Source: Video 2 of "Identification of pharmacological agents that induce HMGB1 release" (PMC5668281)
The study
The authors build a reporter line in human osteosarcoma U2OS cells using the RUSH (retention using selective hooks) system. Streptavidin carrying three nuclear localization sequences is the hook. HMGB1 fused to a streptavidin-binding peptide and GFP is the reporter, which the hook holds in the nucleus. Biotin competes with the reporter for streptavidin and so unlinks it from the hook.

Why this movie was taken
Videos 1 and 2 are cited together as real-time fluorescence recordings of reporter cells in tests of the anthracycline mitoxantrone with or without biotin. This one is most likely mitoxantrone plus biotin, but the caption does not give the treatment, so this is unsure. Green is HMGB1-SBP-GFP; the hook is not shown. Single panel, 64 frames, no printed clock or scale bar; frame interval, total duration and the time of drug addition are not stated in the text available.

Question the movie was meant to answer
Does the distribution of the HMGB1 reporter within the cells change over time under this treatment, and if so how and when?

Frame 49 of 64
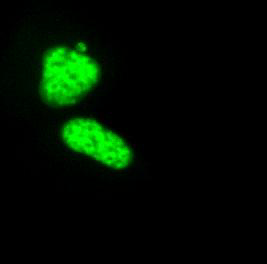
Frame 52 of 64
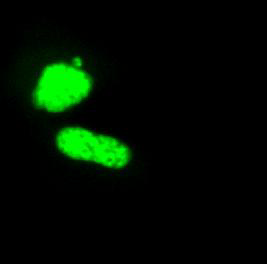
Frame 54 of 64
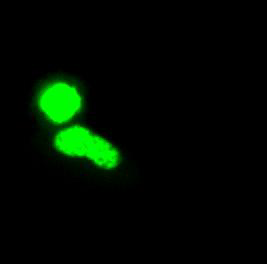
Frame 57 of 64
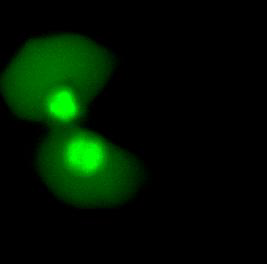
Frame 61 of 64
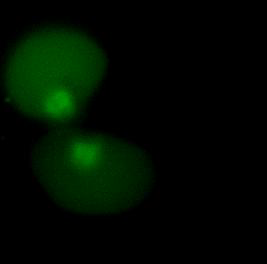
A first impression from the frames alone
Two neighbouring cells start dying together and flood one frame apart, but by different visible routes. Seen: after about 45 frames of mostly nuclear reporter, both nuclei brighten at frame 52. The upper cell rounds up by frame 54, has faint detached-looking bodies at frame 55 and floods at frame 56. The lower nucleus stays long and waisted to frame 55, becomes oval at frame 56 and its cell floods at frame 57, with no comparable compact rounding. The close timing is unlikely if each cell dies independently at a random time, although two cells cannot prove this. Inference: they could be sisters with inherited similar damage, one could trigger the other by contact or released contents, or light, medium or focus could have changed for both. The shared brightening at frame 52 precedes the first flood, so the upper cell's spilled contents are a poor explanation for the lower cell's first change.

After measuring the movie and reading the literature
Two neighbouring cells die almost together
In one movie, believed to show cancer cells under a chemotherapy drug, two of two adjacent cells shrink their nuclei and then spill a nuclear protein into the cell one frame apart; the cause is untested, and one pair cannot separate shared history from chance.

What cannot be tested comes first: the movie holds one pair of cells, no division, no distant cell, no death marker and no exposure reference. Cause is therefore inferred.

What is seen, in 2 of 2 cells: both nuclei contract and then the reporter floods the cytoplasm, at frame 56 in the upper cell and 57 in the lower. The upper loses about 39% of its bright area by frame 54 (partly regained at 55), the lower about 20% by 56. Brightening at 52 is mainly compaction, exaggerated by clipping. It is unmistakable in the upper nucleus. In the lower, the step is inside earlier jitter, though core brightness leaves its previous range at 52 and stays out. I place the lower's onset at 52-54.

'Different routes' is too strong. The lower stays waisted to 55 and never gets as compact, but it also shrinks, then rounds at 56-57, with its cytoplasm brightening first. One sequence with different depth and a lag of one to three frames fits. The faint bodies occupy the upper cell's former footprint, like remnants of retracting apoptotic cells. HMGB1-GFP kept in early apoptosis and lost in secondary necrosis is known. Afterwards the cells lose signal with half-lives of about 5 and 3 frames, which fits separate leakage better than a shared lamp effect.

Why together? The upper's spill comes too late to start the lower's change; an earlier contact signal is not excluded. Shared history is my preferred reading, about 55%: a micronucleus and a bud face each other early on, as after a chromatin bridge, and a neck of signal appears later. But the lower bud was seen only by eye, the neck was not tested against glow, and the cells differ in contraction depth and leak rate. Chance is a serious rival: floods within one frame arise in 5-28% of independent pairs, depending on the assumed spread.

Other movies: 0 of 3 show flooding by death. Video 1 shows a pair condensing without flooding; Videos 3 and 4 show mitosis.

The paper reports cytoplasmic reporter under mitoxantrone plus biotin; I found no neighbour timing in the passages read, and Fig S2 was unavailable. Correlated sister death times are established, in one study with 93 pairs and without a proximity effect, and in another. What remains new is one untracked pair, hence the low score. Tracked sisters, touching non-sisters and distant pairs in the uncropped field would settle it.

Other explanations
1. Chance plus selection of a two-cell field: about 25%. For: n = 1 pair, shared drug start, tight crop, chance 5-28% on assumed spreads. Against: nothing decisive.
2. One cell triggers the other: about 10%. Spill at flood 56 cannot start the lower's change (core out of range at 52, area clearly falling at 54). Not excluded: an earlier mechanical or contact signal, since the upper nucleus moves 11 px at 52 and 20 px at 54 and ends against the lower; or spill hastening the lower's flood at 57.
3. Global light, medium or focus change: about 7%. For: background clipped, no third cell, no bead, micronucleus brightness control failed. Against: areas and shapes change, and the cells are out of phase and leak at different rates. A medium change could still act on two cells with different lags.
4. Truly different death modes in the two cells: about 3%. For: different depth, shape and leak rate. Against: both contract before flooding.
5. Pure display artefact: under 1%. Saturation exaggerates brightening but cannot make area loss, flooding or swelling.

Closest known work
Nearest: PMC6299096 (opened in passages): HCT116 under cisplatin, sister apoptosis times correlate (rho about 0.64, 93 pairs), and similar sister fates were not explained by proximity. Same: a DNA-damaging drug and close death times in related cells. Differs: tracked lineages, other drug and line, no HMGB1. What is left as new: only one untracked pair seen with an HMGB1 reporter.
PMC6303304 (opened in passages): time-to-death of sister leukaemia cells strongly correlated; vincristine is the illustrated drug. For daunorubicin, an anthracycline, it reports no link between time since division and time-to-death; I did not confirm a sister result for that drug.
PMC12528690 (opened in passages): retracting apoptotic cells leave footprints that round into vesicles, resembling the bodies at frames 53-56.
PMC10836653 (opened in passages): HMGB1-GFP kept in early apoptosis and lost in necrosis or secondary necrosis in Drosophila.
PMC6203740 (search opening only): necroptosis sensor, two modes of DAMP release.
Eight searches found no paper on paired HMGB1 flooding under mitoxantrone; that is not proof of absence.

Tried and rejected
Gain jump at 52: area and shape changes argue against it, but the micronucleus brightness control failed (lost at frames 46-48; only a 9 px fragment at 52, none at 53), so a small gain change is not excluded. Duplicate frames: none. Spill from the upper as first cause: rejected by order. Distant-cell control: none in the crop. Per-nucleus condensation timing in Video 1: not separable while nuclei touch. Automatic bud detection found the upper micronucleus but not the lower bud. Watershed failed at frame 3 and merged segments at 54; the frame 3 row was ignored.

